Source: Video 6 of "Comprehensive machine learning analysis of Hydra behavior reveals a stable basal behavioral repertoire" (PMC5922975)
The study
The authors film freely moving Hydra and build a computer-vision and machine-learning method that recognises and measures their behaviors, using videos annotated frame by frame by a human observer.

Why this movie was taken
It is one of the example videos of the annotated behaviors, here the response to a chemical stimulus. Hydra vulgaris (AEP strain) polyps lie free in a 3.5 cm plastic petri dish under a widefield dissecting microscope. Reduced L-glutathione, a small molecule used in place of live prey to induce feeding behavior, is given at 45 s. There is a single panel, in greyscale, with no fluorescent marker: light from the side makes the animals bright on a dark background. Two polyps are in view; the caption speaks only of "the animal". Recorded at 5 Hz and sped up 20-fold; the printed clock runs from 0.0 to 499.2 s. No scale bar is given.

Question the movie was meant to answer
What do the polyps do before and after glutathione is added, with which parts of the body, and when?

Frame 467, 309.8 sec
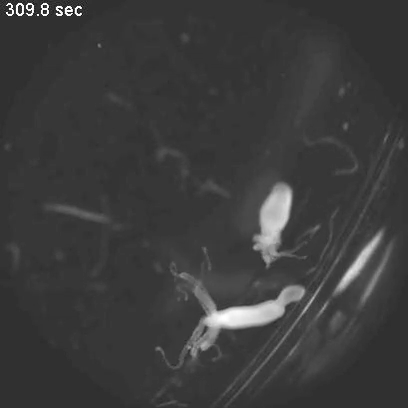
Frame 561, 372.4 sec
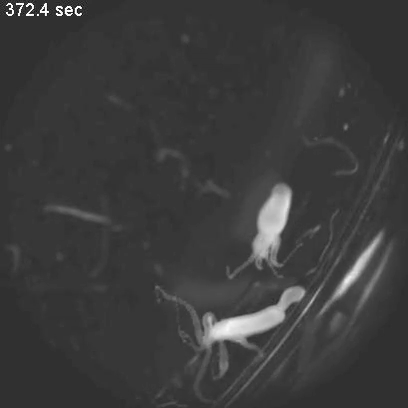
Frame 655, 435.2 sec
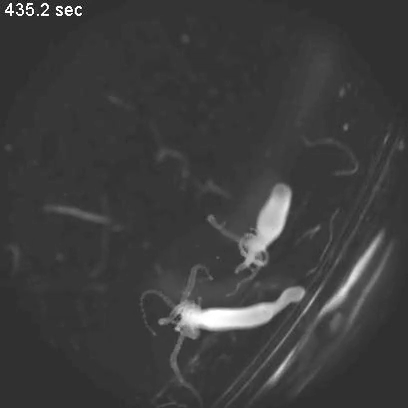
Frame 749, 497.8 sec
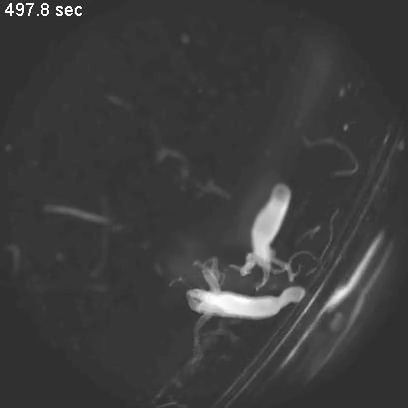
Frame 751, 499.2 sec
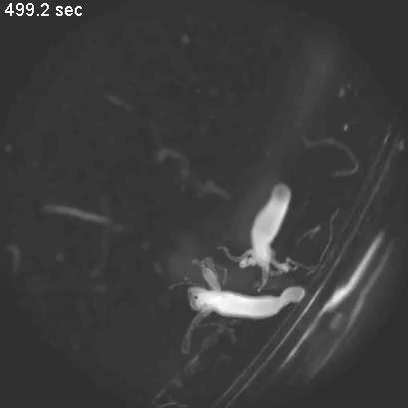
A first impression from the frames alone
A blunt, enlarged head region projects beyond the tentacle bases late in the response and carries a dark spot: possible swollen hypostome with a gaping mouth. Seen: at rest (frame 1) the head is a narrow tip with tentacles arising almost at its end. By frames 749-751 a broad bright region extends ahead of the apparent tentacle bases. It has a hollow outline that shrinks to a small dark spot within 1.4 s. Known: glutathione can open the Hydra mouth, and the mouth opens by deformation of epithelial cells in the hypostome. Inference: the head-end geometry, not only the spot, is what an enlarged or opening hypostome would give. It would put mouth movement more than seven minutes into the response. Tentacles folded over the head or passing behind the column could look the same, so this is only a candidate.

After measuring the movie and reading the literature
Apparent gaping Hydra mouth is probably folded tentacles
At the very end of a film of one Hydra reacting to a food chemical, what looks like a swollen head with an open mouth is best explained as shortened tentacles curled back over the head with a small gap between them, although a briefly visible mouth cannot be ruled out.

What could not be tested comes first: the tentacles could not be traced to their bases at full frame rate, and no other movie opened shows this response well enough to repeat it. The report concerns one polyp and, for the named appearance, two frames.

When Hydra meets glutathione its tentacles shorten, writhe and curl towards the mouth, which may then open. The first reader saw, late in the response, a broad bright head ahead of the tentacle bases, with a hollow shrinking to a dark spot, and suggested a swollen hypostome with a gaping mouth.

The outline and spot are in the pixels of frames 749 and 751. The description of them needs correcting. The front of the region is grey, about 90-125, like the curled tentacles of 743-747, while the solid head is 193-246. The resting head already has a blunt dome about 13 px beyond the nearest side tentacle base. Median width close behind the tip is 13.5 px before glutathione (32 frames) and 12.8 px late (33 frames); further back the head and column widen as the body shortens. One measurement goes the other way: frame 749 is wider than 91-99% of 74 recent frames, less so at a stricter threshold, and 751 is not consistently wide. Overlapping tentacles could do this, and so could a brief movement of the head.

The preceding frames favour tentacles. One points forward in 741-743, two curled stubs stand there in 745, one makes a ring in 747, and a similar grey cap follows. The gap is already in front of the solid tip in 745 and 747, and is within a few pixels of the same place in 751. Deep gaps near the head occur in 0 of 32 frames before glutathione and 188 of 326 after. Only 22 of 326 lie at the tip near the axis, so a gap placed like this one is uncommon, and these begin at frame 343. I viewed 20 of those 22: tentacles plainly border the gap in 18, two are unclear, and none is enclosed by solid head. That judgement was by eye and unblinded.

Against this, the 751 spot touches the head and is the most central of the three, and a fixed position also fits a mouth. I give a mouth 13%. It would add little: the paper says Video 6 runs through writhing, ball formation and mouth opening, and Fig 1k shows a feeding posture as late as 970.8 s.

Conclusion: a real appearance, probably overlapping tentacles in projection; it does not by itself show mouth opening or an enlarged hypostome.

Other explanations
1. The spot in 751 is the mouth. About 13%. For: the paper points to Video 6 for a sequence ending in mouth opening; central position in 751; steady position in 745-751. Against: in 745 and 747 the gap lies between visible stubs ahead of the solid tip; the cap has tentacle brightness.
2. An enlarged hypostome without a resolved mouth. About 6%. For: frame 749 is wider than 91-99% of recent frames at threshold 185; the head is wider 8-20 px behind its tip than at rest. Against: in 751 the 8-12 px width is back among the lowest 5-7% (thresholds 185 and 200); the column is wider still; overlapping tentacles add light and could widen 749.
3. Compression, focus or saturation alone. About 1%. The spot is only 5 px in area, but the gap is in 3 sampled frames and nearby tentacles are sharp. Saturation hides detail inside the solid head.

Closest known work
Nearest: PMC5922975 (source, opened): same movie; says it shows writhing, ball formation and mouth opening. What is left beyond it is only the identity and time of one spot, which this movie cannot settle; nothing established is new.
PMC3797082 (passages opened): allatotropin causes dose-dependent hypostome extrusion in Hydra plagiodesmica, scored at 3, 5 and 15 min. Same: hypostome movement over minutes. Different: peptide and prey, another species.
PMC10770230 (searched passages only): review mentioning glutathione in prey capture; nothing on this appearance.
A study of Hydra mouth opening by epithelial cell deformation is recalled from memory; searches did not return it. A lead only.

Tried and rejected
Width at threshold 150 was contaminated by tentacles (up to 35 px in frame 739), so an opened mask at 185 was used, then repeated at 170 and 200. Even this mask depends on threshold in 749 and 751. Other movies as controls: heads saturated or too small. The small polyp was viewed, not measured; no mouth is resolvable. Skipped file frames such as 750 and 752 were not available. First-draft wording that the head does not widen was too broad and is narrowed here.

